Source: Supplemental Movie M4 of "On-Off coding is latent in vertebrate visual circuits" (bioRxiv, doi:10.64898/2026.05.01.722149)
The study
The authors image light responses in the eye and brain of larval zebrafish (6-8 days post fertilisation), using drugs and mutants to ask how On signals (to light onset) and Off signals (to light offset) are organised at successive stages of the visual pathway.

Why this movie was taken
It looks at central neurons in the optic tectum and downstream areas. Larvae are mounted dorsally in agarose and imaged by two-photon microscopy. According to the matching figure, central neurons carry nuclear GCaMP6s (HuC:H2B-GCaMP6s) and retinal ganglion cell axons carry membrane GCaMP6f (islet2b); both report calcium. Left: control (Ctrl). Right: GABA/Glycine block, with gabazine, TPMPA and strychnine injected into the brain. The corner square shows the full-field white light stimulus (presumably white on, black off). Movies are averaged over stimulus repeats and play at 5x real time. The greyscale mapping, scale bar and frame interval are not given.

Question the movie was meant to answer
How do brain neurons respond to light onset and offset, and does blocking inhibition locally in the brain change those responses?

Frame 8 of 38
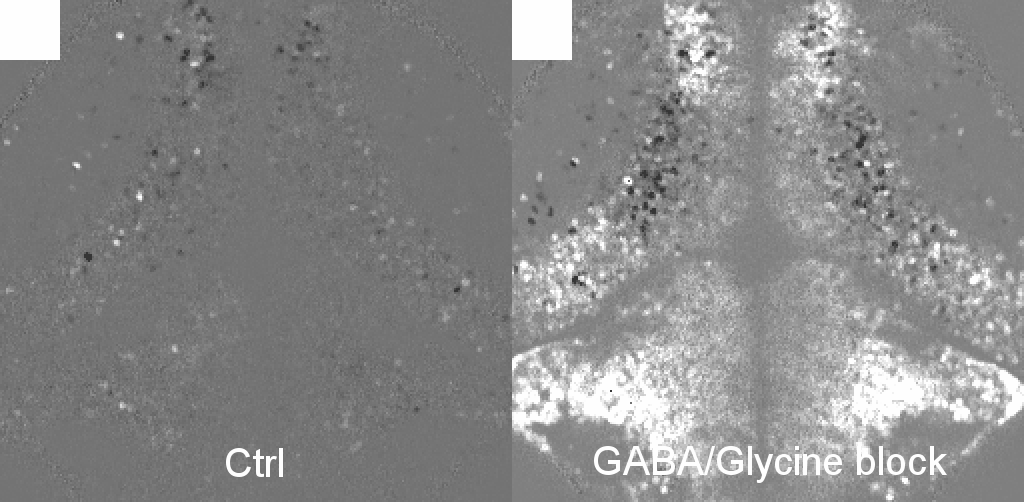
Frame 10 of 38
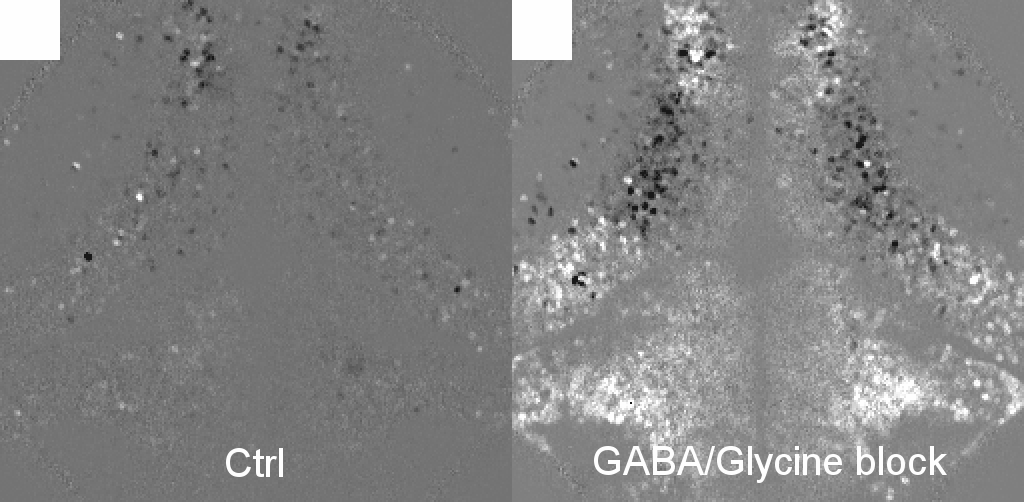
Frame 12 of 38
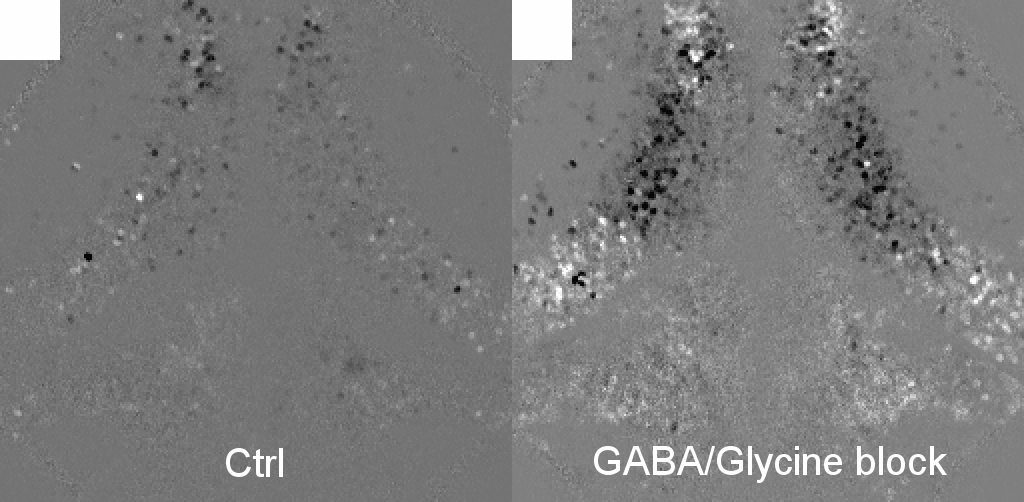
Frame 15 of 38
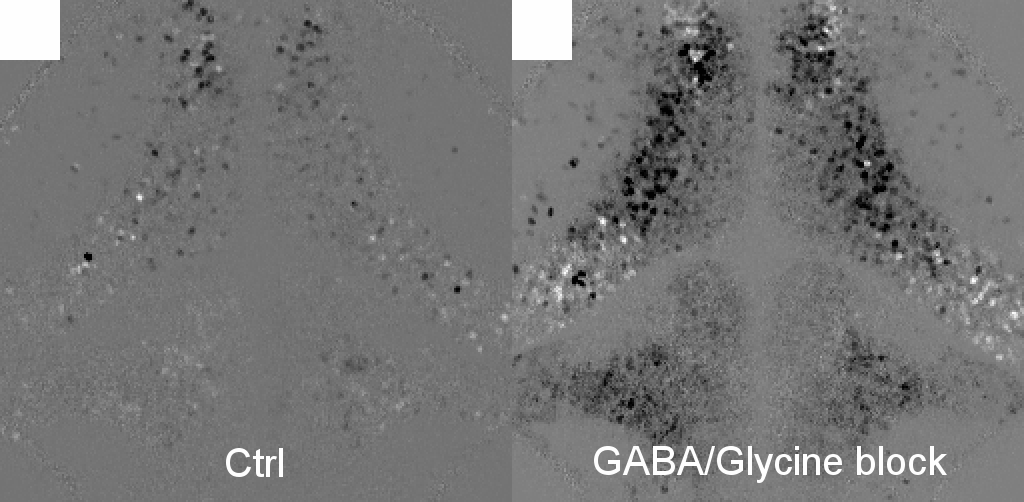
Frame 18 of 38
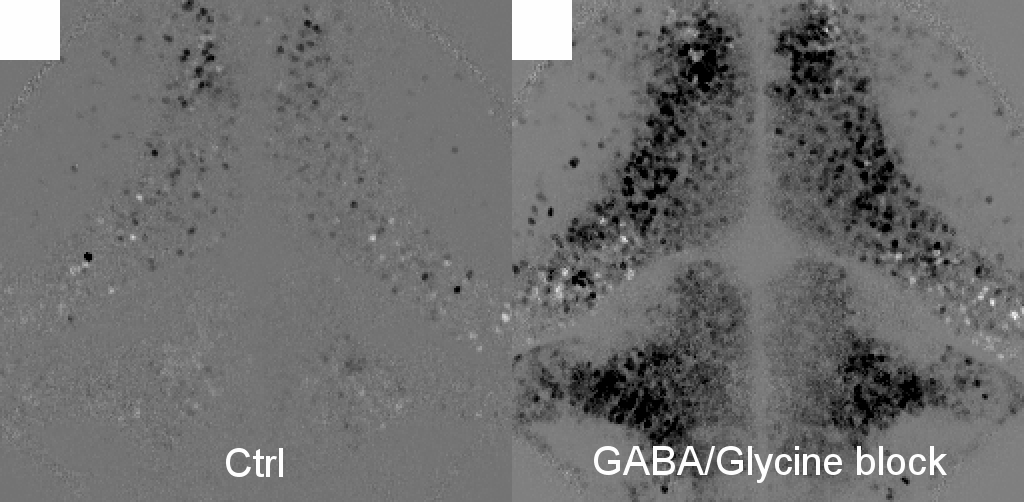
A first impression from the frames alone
The tectum splits into complementary On-lasting and Off-lasting domains with a fairly abrupt shared border. Frames: in light the middle bands fall first while posterolateral cells stay raised (8-15). In darkness posterolateral cells fall while the middle bands stay raised (27-35). The border sits in about the same place in both phases, especially on the left around frames 12 and 31, and is more like a step than a smooth gradient. Established: the tectum is retinotopic along its anterior-posterior axis, and zebrafish retinal circuits vary across the eye. Inference: the border may reflect regional retinal On/Off bias or a tectal domain that survives loss of fast inhibition. Subtracting a cycle average pushes the two phases toward opposite signs, so raw values are needed.

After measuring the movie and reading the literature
Disinhibited fish tectum keeps On and Off territories
In one larval zebrafish recording with brain inhibition blocked, tectal cells brightened at both light onset and offset, but cells in the middle of the visible tectum stayed active longer after offset while cells at the rear stayed active longer after onset; a weaker, less consistent form of the same bias is visible in the control panel, and its cause is untested.

The cause of this pattern cannot be tested with what is available. The light was never moved, axons were not imaged in this plane, and one animal is shown. The other three movies are retinal.

What is seen: with inhibition blocked, tectal cells brighten at both light onset and offset, but not for equally long everywhere. In the middle band 63 of 68 cells keep more of their Off response; in the posterolateral tectum 49 of 52 keep more of their On response. Never-clipped tiles agree, 158 of 168 and 109 of 116, so display clipping is not the reason. Subtracting a cycle mean exaggerates the contrast but cannot produce different residuals within a cycle. The first reader's words "lasting" need care: half-fall times are nearly equal across regions. What differs is response size, time of peak and how much plateau remains.

The border sits at the same place in both phases, about 221 px along the left band and 265 px along the right. It is abrupt only on the left, about 12 µm; on the right it spreads over about 40 µm. The anterior end is mixed, 11 of 42 On-lasting.

The control panel, which the first reader did not use, shows a weaker version. On-preferring cells are 1 of 33 anteriorly, 18 of 67 in the middle and 25 of 39 posteriorly (middle versus posterior, p=0.016 and 0.010). Thus the regional bias is unlikely to be made by the drug. But 14 of 39 posterior cells prefer Off, the anterior zone changes character under drug, and matching cells between panels is not established (p 0.052 within position bins). That inhibition hides the bias is inference.

Three origins remain. A single small screen in front of both eyes covered about ±43° by my calculation, and posterior tectum views the rear, so rear cells may have seen mostly scattered light. The border's rear position and strong posterior responses speak against this. Retinal polarity varies around the eye, but Fig 6 shows no evident border in axons, under different conditions. Tectal functional types vary front to back.

The paper pools polarity and does not map it; Fig 7H contains the colour difference without comment, and Fig S4C gives no clear border by eye. The nearest opened paper, PMC11864986, already shows position-dependent tectal function. What is left as new is the opposite long-phase zones under disinhibition, in one animal. Repeating with surround light in several fish would decide.

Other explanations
1. Screen geometry, 0.40 as origin. Needs the light moved or wrapped around; cannot be run here. SEEN: none. Methods: both eyes faced one 3 x 1.9 cm screen at 1.6 cm, about ±43° azimuth by my calculation. Anterior tectum views the frontal field, posterior the rear (PMC8788132). For: bilateral mirror borders, present in control. Against: posterior cells respond strongly to both steps; border is about 60-70% along the visible band, farther back than a linear 43° edge suggests; low light pushed adult retinal output toward Off, while this rear zone leans On.
2. Regional retinal bias, 0.30. Needs axon imaging in this plane; not available. For: On-Off balance varies around the larval eye (PMC7416113). Against: the contrast described there is mainly dorsal-ventral; Fig 6B,C shows AF10 axons mostly mixed white/green with no anterior-posterior border evident by eye, though in another plane, other illumination and with the eye, not brain, blocked.
3. Tectal domain, 0.30. For: functional types separate along the anterior-posterior axis and later-born cells are posterior (PMC11864986). No direct test.
4. Mean subtraction or clipping, 0.05. Tested and not supported: effect stays in never-clipped tiles and relative to each pixel's own minimum.
5. Uneven drug or epileptiform spread, 0.10 as main cause. Not testable. Does not predict the control bias; could explain left-right difference and the anterior mixture.
6. On plateau carry-over reducing the Off step. Probably contributes; cannot choose which region has the long On.

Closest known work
Nearest: PMC11864986 (opened, passages): tectal functional types, including On and Off groups, vary along the anterior-posterior axis. Same: position-dependent tectal function. Left as new: under inhibition block, On-Off cells split into opposite long-phase zones, in one animal.
PMC7416113 (opened, passages): On-Off balance varies around the larval eye; retina, mainly dorsal-ventral.
PMC7550190 (opened, passages): anterior-posterior differences in object size and direction; no On/Off split in passages read.
PMC8788132 (opened, passages): On, Off, Dual luminance cells and axon retinotopy; no regional polarity split in passages read.
PMC7955152 (opened, full): same lab, brain-wide On and Off maps by wavelength; text does not discuss tectal position; figure not seen.
PMC7864920 (opened, passages): optical artefacts in tectal mapping.
PMC7694941 (opened, passages): cannot separate On from Off.
Sajovic & Levinthal 1983 (picrotoxin/bicuculline, zebrafish tectum): seen only as a reference; not read.

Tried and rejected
Mean subtraction or clipping as the whole effect: rejected. Half-fall times differ by region: not supported, nearly equal. Two clean zones along the whole band: rejected, anterior 11/42 On-lasting. Abrupt on both sides: rejected, left only. Cell-by-cell match with control: not established (rho 0.165, p 0.052 aligned; 0.10, p 0.25 unaligned). Control bias as a clean split: rejected, 14/39 posterior ROIs prefer Off. Repeat in M1-M3: retina, untestable. Eight searches for a tectal On/Off border found none; titles and abstracts of open papers only.

